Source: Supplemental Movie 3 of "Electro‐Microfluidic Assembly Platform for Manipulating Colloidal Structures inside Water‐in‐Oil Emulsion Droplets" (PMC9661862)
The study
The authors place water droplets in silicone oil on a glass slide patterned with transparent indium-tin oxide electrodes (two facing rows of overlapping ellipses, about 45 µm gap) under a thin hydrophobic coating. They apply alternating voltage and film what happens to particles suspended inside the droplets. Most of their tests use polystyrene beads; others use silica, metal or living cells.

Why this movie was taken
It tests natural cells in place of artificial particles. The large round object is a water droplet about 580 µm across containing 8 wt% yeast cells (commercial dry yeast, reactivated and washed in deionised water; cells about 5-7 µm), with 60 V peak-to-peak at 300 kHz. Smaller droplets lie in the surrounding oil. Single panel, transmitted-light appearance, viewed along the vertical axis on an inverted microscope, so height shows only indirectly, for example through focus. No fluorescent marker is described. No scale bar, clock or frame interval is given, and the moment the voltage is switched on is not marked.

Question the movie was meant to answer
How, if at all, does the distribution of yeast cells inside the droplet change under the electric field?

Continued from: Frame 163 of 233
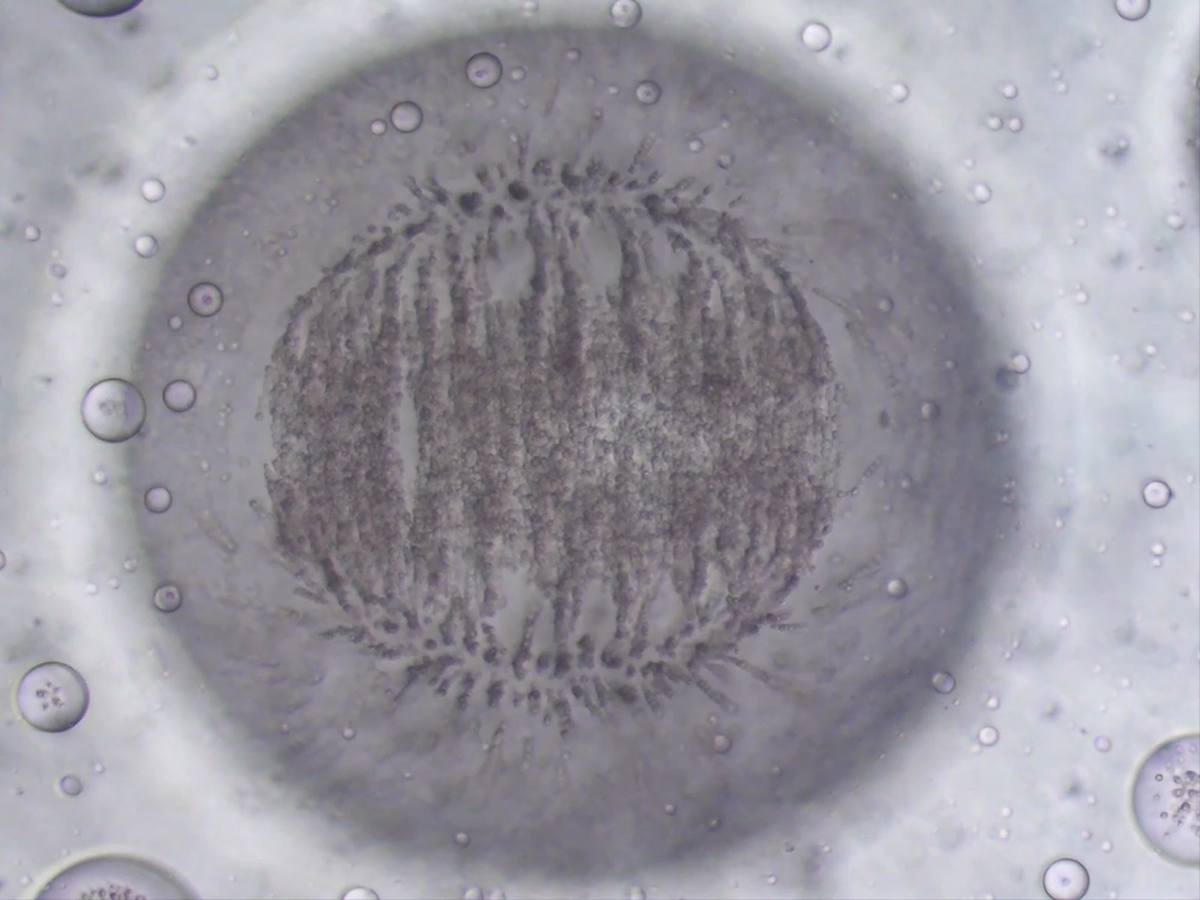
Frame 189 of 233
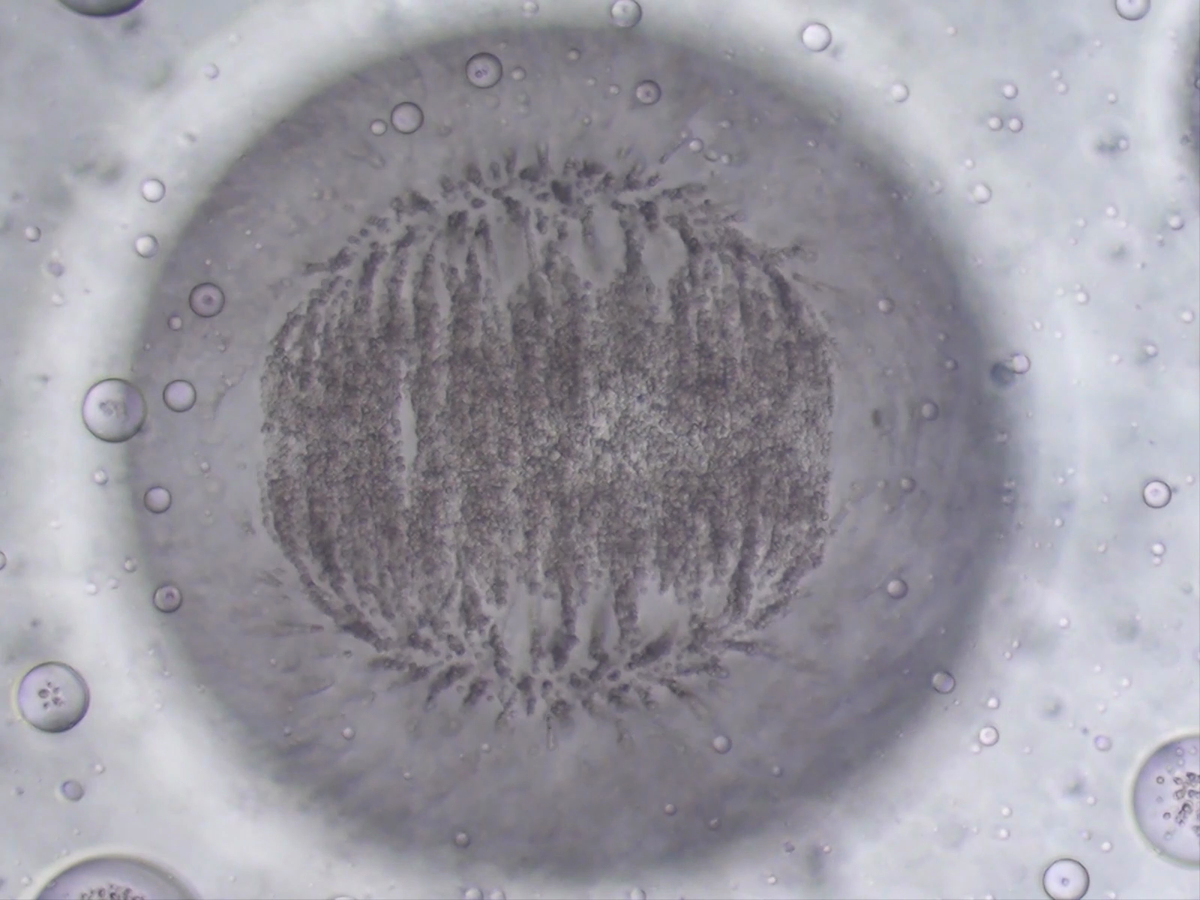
The yeast sheet takes in chains from both flanks, while the columns at its ends rearrange instead of settling. On the right, a thin arc hugs the edge around frames 172-176; by frames 185-189 it is no longer separate, and the pale fringe has become resolved, closely packed cells. On the left, a beaded string approaches, touches the edge by its inner tip around frame 181 and then swings flat against it by frames 184-189. Docking by one end before lining up is what attraction between polarised chains should give. The supply is not used up: at frame 189 a dark clump and faint lengthwise strings stand outside the right edge, and another string is gathering on the left.

Inside, individual cells resolve over more of the sheet and the dark stripes soften, as expected if neighbouring chains keep interlocking. The lens-shaped gap is thinner but still open.

At the lower end, the compact, even spots become irregular clusters, and some clear pockets merge into fewer, wider ones. This weakens my suggestion that dipole repulsion was holding columns at a stable spacing: columns probably tilt, slide and join, though changing height could also alter their outlines.

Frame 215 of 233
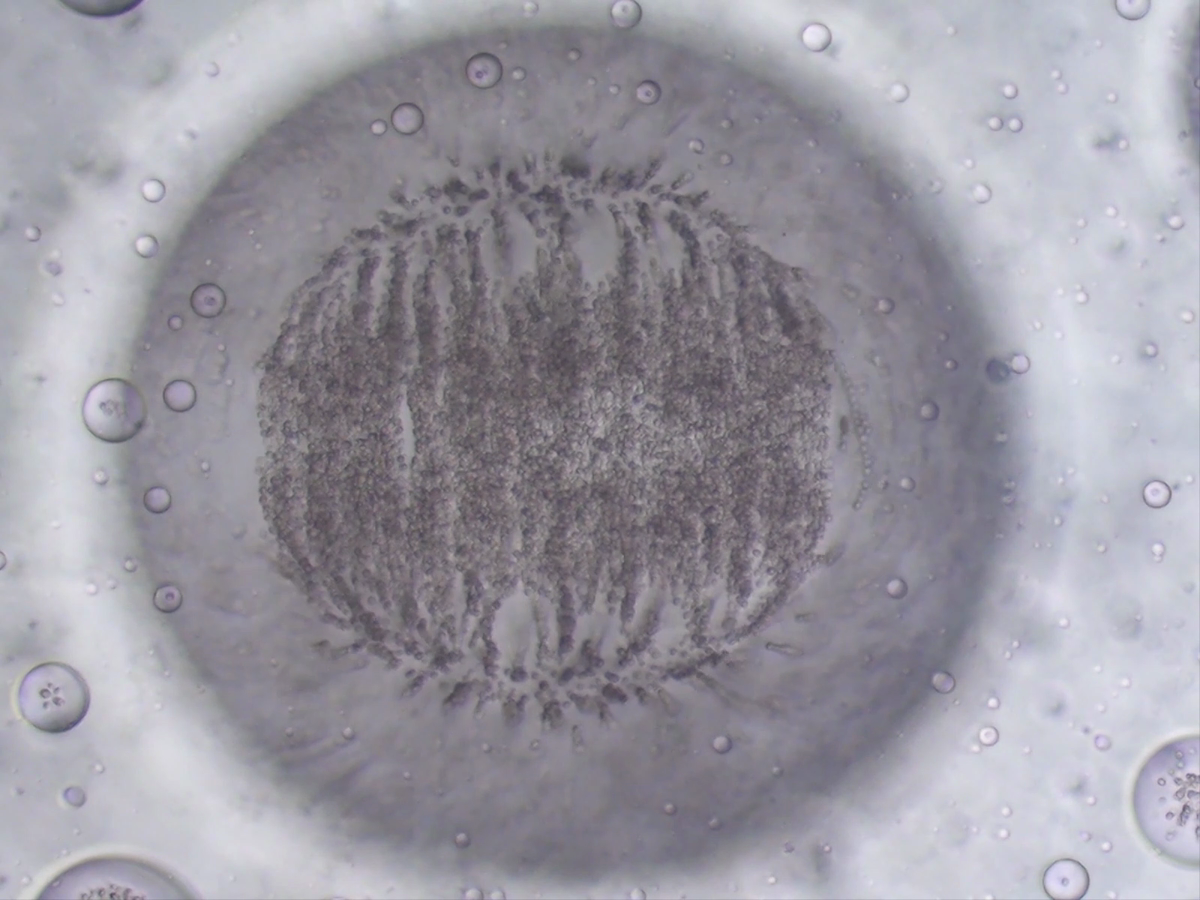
The yeast sheet is still recruiting cells from its flank. On the right, a small dark clump that had stayed well outside the edge drifts inward, slowly until about frame 206 and faster by frame 215, covering roughly 20 µm. A beaded single-file arc has come into view beside it, still separated from the sheet by a narrow strip of water. Speeding up on approach fits attraction between polarised cells, which strengthens steeply at short range, although inward flow could contribute.

At the lower right corner, ragged oblique chains have folded into a smoother, continuous rim. At the lower end, the clear pocket left of the middle becomes a rounded, well-bounded oval, while others narrow or are crossed by chains, so the columns are still rearranging. Rods at both ends now creep inward at only about 0.2 µm per frame, far slower than earlier in the movie, as expected once most nearby cells have been collected and the packing resists further entry. Individual cells resolve more widely across the middle, but the lens-shaped gap persists and overall size barely changes: the array is now mainly refining its packing.

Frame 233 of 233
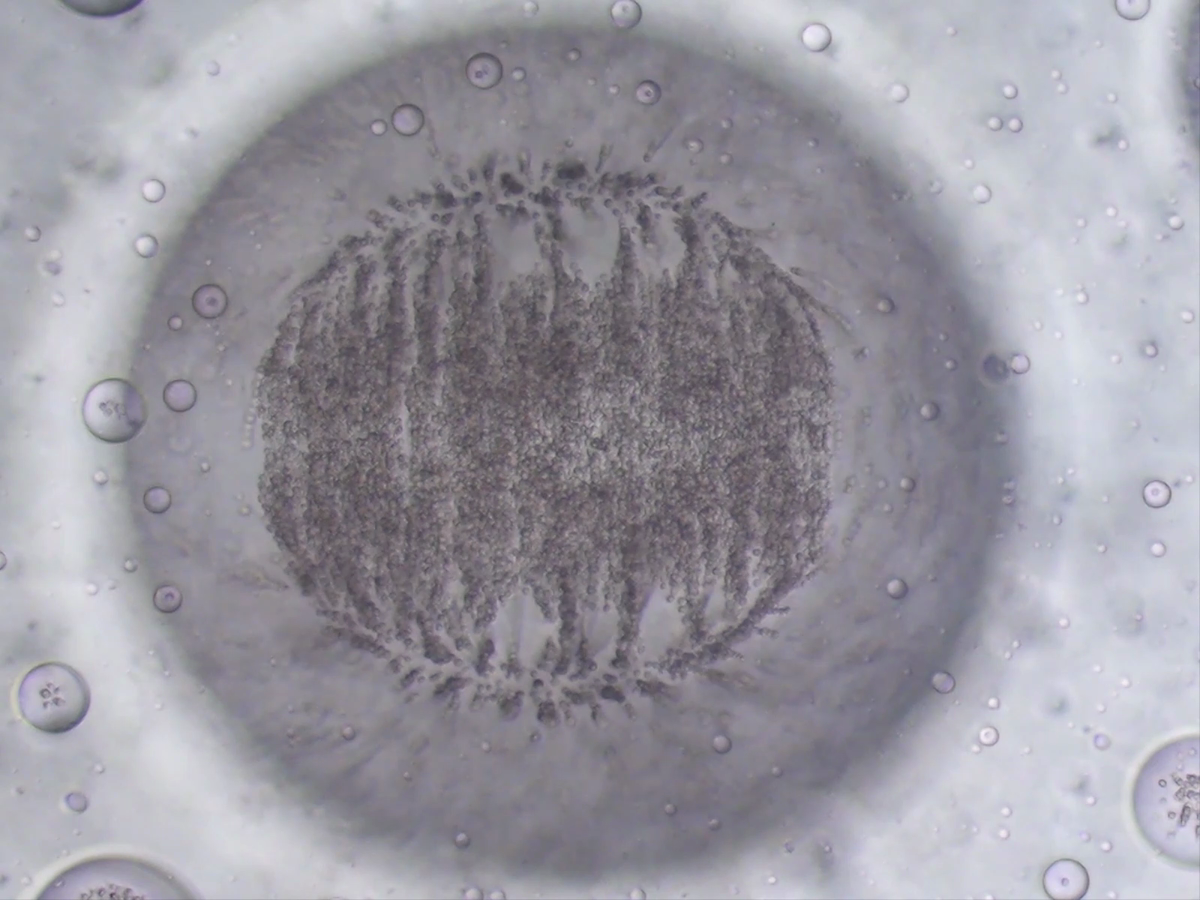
The yeast sheet completes another capture and keeps repacking, without reaching a fixed arrangement by the movie's end. The dark clump on the right meets the edge by about frame 218, and its beaded companion closes the strip of water and is no longer separate by frame 224. New oblique chains then appear outside the upper right shoulder, with fainter ones on the left flank, so outlying cells are probably still arriving, perhaps from other heights.

The lens-shaped gap shrinks to a faint slit, supporting a slowly healing packing defect. At the lower end, a second clear pocket opens to the right of the oval, which itself becomes pointed; the upper pockets widen too. Columns there probably bundle sideways, clearing water between them while the middle stays dense.

Overall, the initially dispersed yeast have become an aligned, compact array, fitting dipole chaining plus dielectrophoretic collection, possibly aided by flow. No lasting release is seen, so reversibility and cell viability remain untested here.

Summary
Yeast cannot swim, so outside forces rearrange them here. Intact cells in dilute water probably polarise in the field, attract end to end into chains, and are drawn toward strong field. The cells start dispersed (frame 26) and stay almost still until movement begins abruptly at frames 35-36, suggesting voltage onset. Alignment appears at frames 37-44 while cells around the margin first spread outward. From about frames 48-53 this reverses: cells at both ends move toward the middle, fastest (about 0.6-0.9 µm per frame) around frames 58-93 and only about 0.2 µm per frame by frame 215. Alignment strengthens without interruption into thick parallel bundles with depleted lanes by frame 77; a focus shift at about frames 54-66 only makes the chains look looser. From frames 85-111 flank cells join the array, shown most directly by a loose string folding against its edge at frames 99-111. By frame 137 cells almost fill the central lane, and by frames 163-189 the middle is a closely packed sheet of resolvable cells. Chains keep docking on both flanks, still at frames 206-224. At the fanned ends, columns keep rearranging around clear pockets, while the lens-shaped gap shrinks to a slit by frame 233. After about frame 93 the array's length barely changes and its width grows from about 345 to 380 µm.

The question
The yeast change from a dispersed suspension into an aligned, compact array in the middle of the droplet, with chains running lengthwise and diverging at both ends. The movie answers this clearly for the final distribution: compare frame 26 with frames 77, 111 and 233. It answers only partly how this happens. Field-like alignment (frames 44-77) strongly supports dipole chaining. Inward motion along the chains supports dielectrophoretic collection, but field-driven flow and settling onto the droplet's floor could also help. The authors' other movies favour dielectrophoresis: at the same voltage and frequency, polystyrene beads clear from the centre of a smaller droplet, and in a mixed droplet beads lie along the flanks while yeast pack the centre, so a flow or settling shared by all particles cannot be the whole cause. Voltage onset is inferred, there is no matched field-off yeast control, and height is seen only through focus, which also shifts during filming, so the fraction of cells collected is unknown. Neither release nor viability is tested.

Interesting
First, yeast in small neighbouring droplets also gather: cells scattered at frame 26 form central groups by frame 93, and still do in neighbours at frame 233. Settling on a curved floor or a field reaching beyond the main droplet could explain this. The gathering is clear, the cause uncertain; filming with the voltage off would separate them.

Second, the cells spread outward for about ten frames before collecting inward, while the droplet itself shifts by about 8 µm by frame 44. A brief flow or change in droplet shape at onset may act first, with the slower pull on polarised cells winning later; this is a guess. Uncharged tracer particles too small for dielectrophoresis, filmed with a voltage log, would show whether the water moves the same way.

Third, some cells join very late (frames 206-224), and new chains still appear outside the array at frame 233. They may come from other heights or weaker field. Dead, leaky cells are a less obvious explanation, since in other work dead yeast were also attracted at this frequency and the pull on live yeast was weak at or below 300 kHz [PMC7281093]. A viability dye with confocal imaging, plus a frequency sweep, could show whether capture order follows membrane integrity or starting position.

